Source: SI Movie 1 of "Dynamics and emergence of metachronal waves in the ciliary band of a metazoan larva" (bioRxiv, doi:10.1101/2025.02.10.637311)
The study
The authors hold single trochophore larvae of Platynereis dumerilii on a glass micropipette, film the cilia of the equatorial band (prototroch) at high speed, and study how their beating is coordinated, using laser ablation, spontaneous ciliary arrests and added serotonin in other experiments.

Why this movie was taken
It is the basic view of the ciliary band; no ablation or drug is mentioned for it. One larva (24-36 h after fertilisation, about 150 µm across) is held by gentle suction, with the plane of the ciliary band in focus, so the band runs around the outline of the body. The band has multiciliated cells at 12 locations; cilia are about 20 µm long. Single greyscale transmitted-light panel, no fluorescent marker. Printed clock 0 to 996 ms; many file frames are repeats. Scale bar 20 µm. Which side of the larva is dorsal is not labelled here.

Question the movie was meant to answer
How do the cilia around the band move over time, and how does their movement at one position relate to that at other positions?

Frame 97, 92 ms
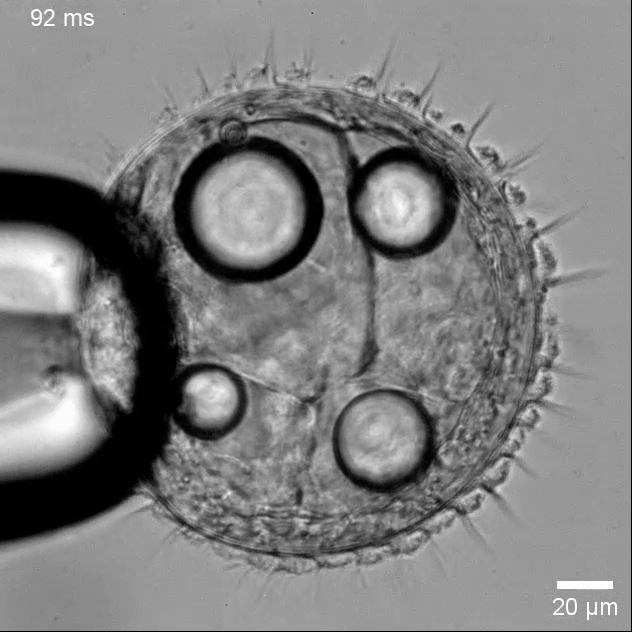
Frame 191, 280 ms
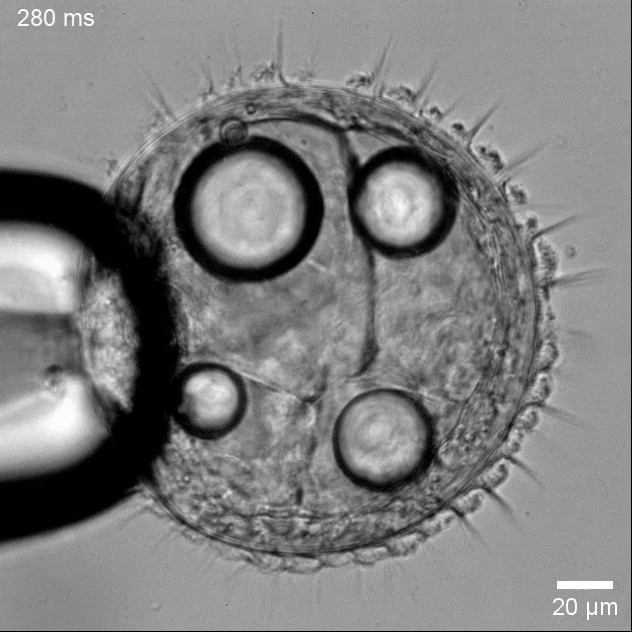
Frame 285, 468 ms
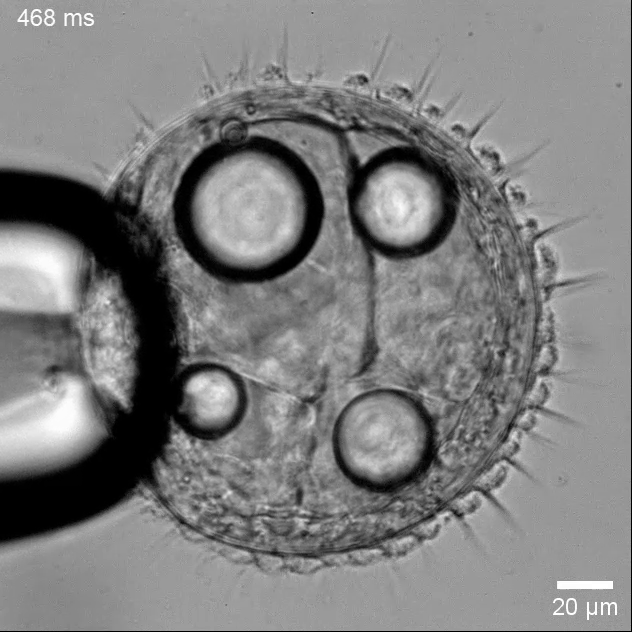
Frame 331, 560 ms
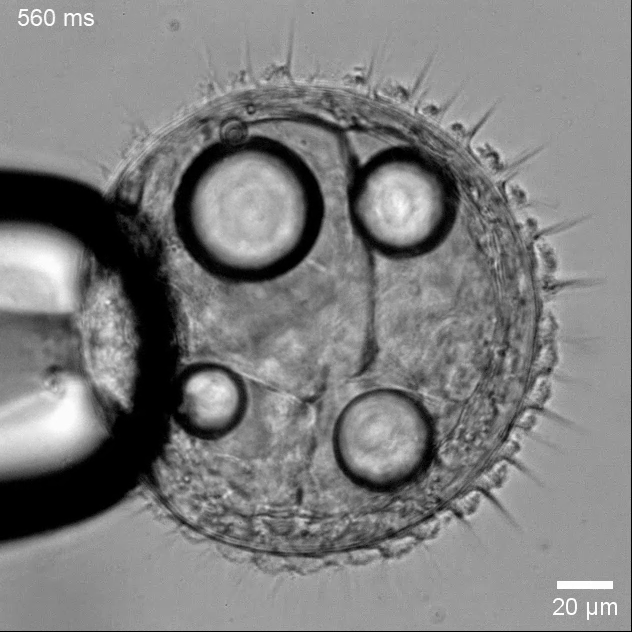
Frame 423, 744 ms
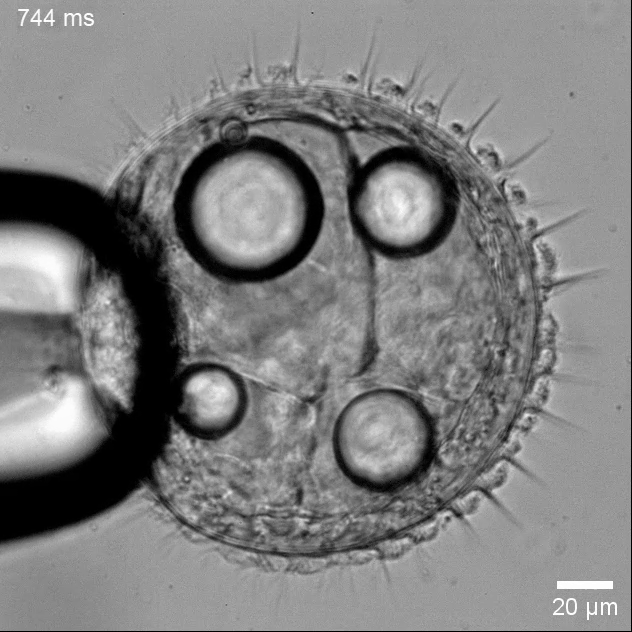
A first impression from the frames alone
Adjacent stretches of one ciliary band keep different steady rhythms and slip past each other by more than a full wave. Tracking in the earlier notes gives about 86 ms per beat upstream and 99 ms downstream, so the upstream stretch gains about 1.25 beats by 928 ms. Both stretches still carry an orderly clockwise wave. A single band-wide metachronal wave would need one shared frequency, so the band looks like a chain of separate wave-makers. Weak coupling across the boundary is an inference from the unbounded slip.

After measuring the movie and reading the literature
Neighbouring ciliary cells beat at different steady rates
Around the larva's ring of beating cilia, cells carry their own waves at their own steady rates, and one neighbouring pair drifts apart by 1.25 beats in under a second; this is the main result of the source paper, plotted there for what looks like the same larva.

Two tests of the reading cannot be run here: one second of film cannot show that slip is unbounded, and no perturbation in this movie tests its cause. What can be seen is clear.

The band looks like one clockwise wave but behaves as a chain of separate ones. I unwrapped the outline into an angle-time picture. The travelling dark bundles break about every 30 degrees, where the standard-deviation image shows gaps between cells. Frequency is nearly flat within a cell and steps at its edge. The cell upstream of the top of the body beats at 11.6 Hz, its downstream neighbour at 10.1 Hz; counting bundles directly gives 85-86 and 99 ms per beat, the first reader's values. The upstream cell gains 1.25-1.27 beats between 92 and 928 ms, almost linearly, while halves of either cell stay within 0.04 beat. The frames are distinct and both cells lie clear of the pipette blur.

Across the band, 5 of 7 well-resolved boundaries slip by more than the largest within-cell control, 0.15 beat. Only one of the seven passes a full beat. One pair slips no more than a control and another is borderline, so locking of close pairs is not excluded.

In another larva (SI Movie 4), 5 of 5 measured boundaries slip before an arrest and 3 of 5 clearly after it. SI Movie 2, aliased as decoded, shows a step at one boundary, of uncertain size; SI Movie 3 shows no clear step and cannot decide.

Weak coupling is inferred. A simulation through the same pipeline shows that the uniform slip fits coupling from about zero to below about 0.3 Hz, against 1.48 Hz detuning.

The paper reports this as its main result. Figure 1 appears to show this same larva with the same step of about 1.4 Hz between cells 1 and 12. Figure 2 shows phase bounded within a cell and drifting between neighbours for 30 s. The text speaks of 'separate, local metachronal waves'; stepped profiles appear in 21 larvae, and under serotonin. Cut gaps unlock a cell's two sides, and a wave survives in a small patch. Zebrafish nose cilia also show stable frequency patches linked to single cells (PMC9940908).

The finding is real and correctly read, but not new. What remains is small: coupling strength, and whether nearly equal neighbours lock briefly, which need the long recordings.

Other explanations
1. Miscounted bundles in the pipette blur: <2% for B-C; coherence 0.94-0.98, three heights and direct counting agree. 2. Repeated or spliced frames or wrong clock: <1%; would affect all cells alike, while half-cell controls stay together. 3. Tilted band or optics: <2%; shifts phase, not frequency (reasoning). 4. One band-wide wave with bounded wobble: <2% for B-C; for D-E locking or near-equal frequency cannot be told apart. 5. Smooth gradient by pipette strain: about 3%; profile is stepped and not monotonic. 6. Transient change in one cell: not excluded by 1 s of film; against it, linear slip and the paper's 10 s map. 7. Appreciable coupling hidden by the large detuning: about 15%; up to about 0.3 Hz is allowed, which could lock a pair as close as D-E; the paper reports traces of weak nearest-neighbour coupling.

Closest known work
Nearest: source preprint 10.1101/2025.02.10.637311 (passages and all figures opened): same finding, apparently same larva, longer records, many larvae and ablations; nothing in the core claim is left as new. PMC9940908 (zebrafish nose, passages opened): stable frequency patches, cilia of one cell share a similar frequency, no global synchrony; differs in being a 2-D carpet where neighbouring cells may synchronise locally. PMC5531833 (Platynereis ciliomotor circuit, passages opened): arrests, metachronal waves and serotonin; the passages read do not describe cell-by-cell steps. PMC4528573 (Volvox, not opened, abstract opening): metachronal order with periodic phase defects in an algal colony.

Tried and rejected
Single-pixel control failed at mid height (false net slips of -1.09 in E, 5.80 in G, -0.27 in F); replaced by half-cell averages, at most 0.15. Cell A shows half-cell wobble of 0.47-0.58 range, so A-B is not relied on. SI Movie 2 step size of 1.4 Hz in my first draft is withdrawn; only a step at one boundary is kept. SI Movie 3 measured and left undecided. SI Movie 4: upper left flank unusable; after recovery c5-c6 fitted frequencies (9.46 v 9.36 Hz) and net slip (-0.15) disagree in sign. Coupling limit of 0.15 Hz withdrawn in favour of about 0.3 Hz. Literature search found no separate published version.

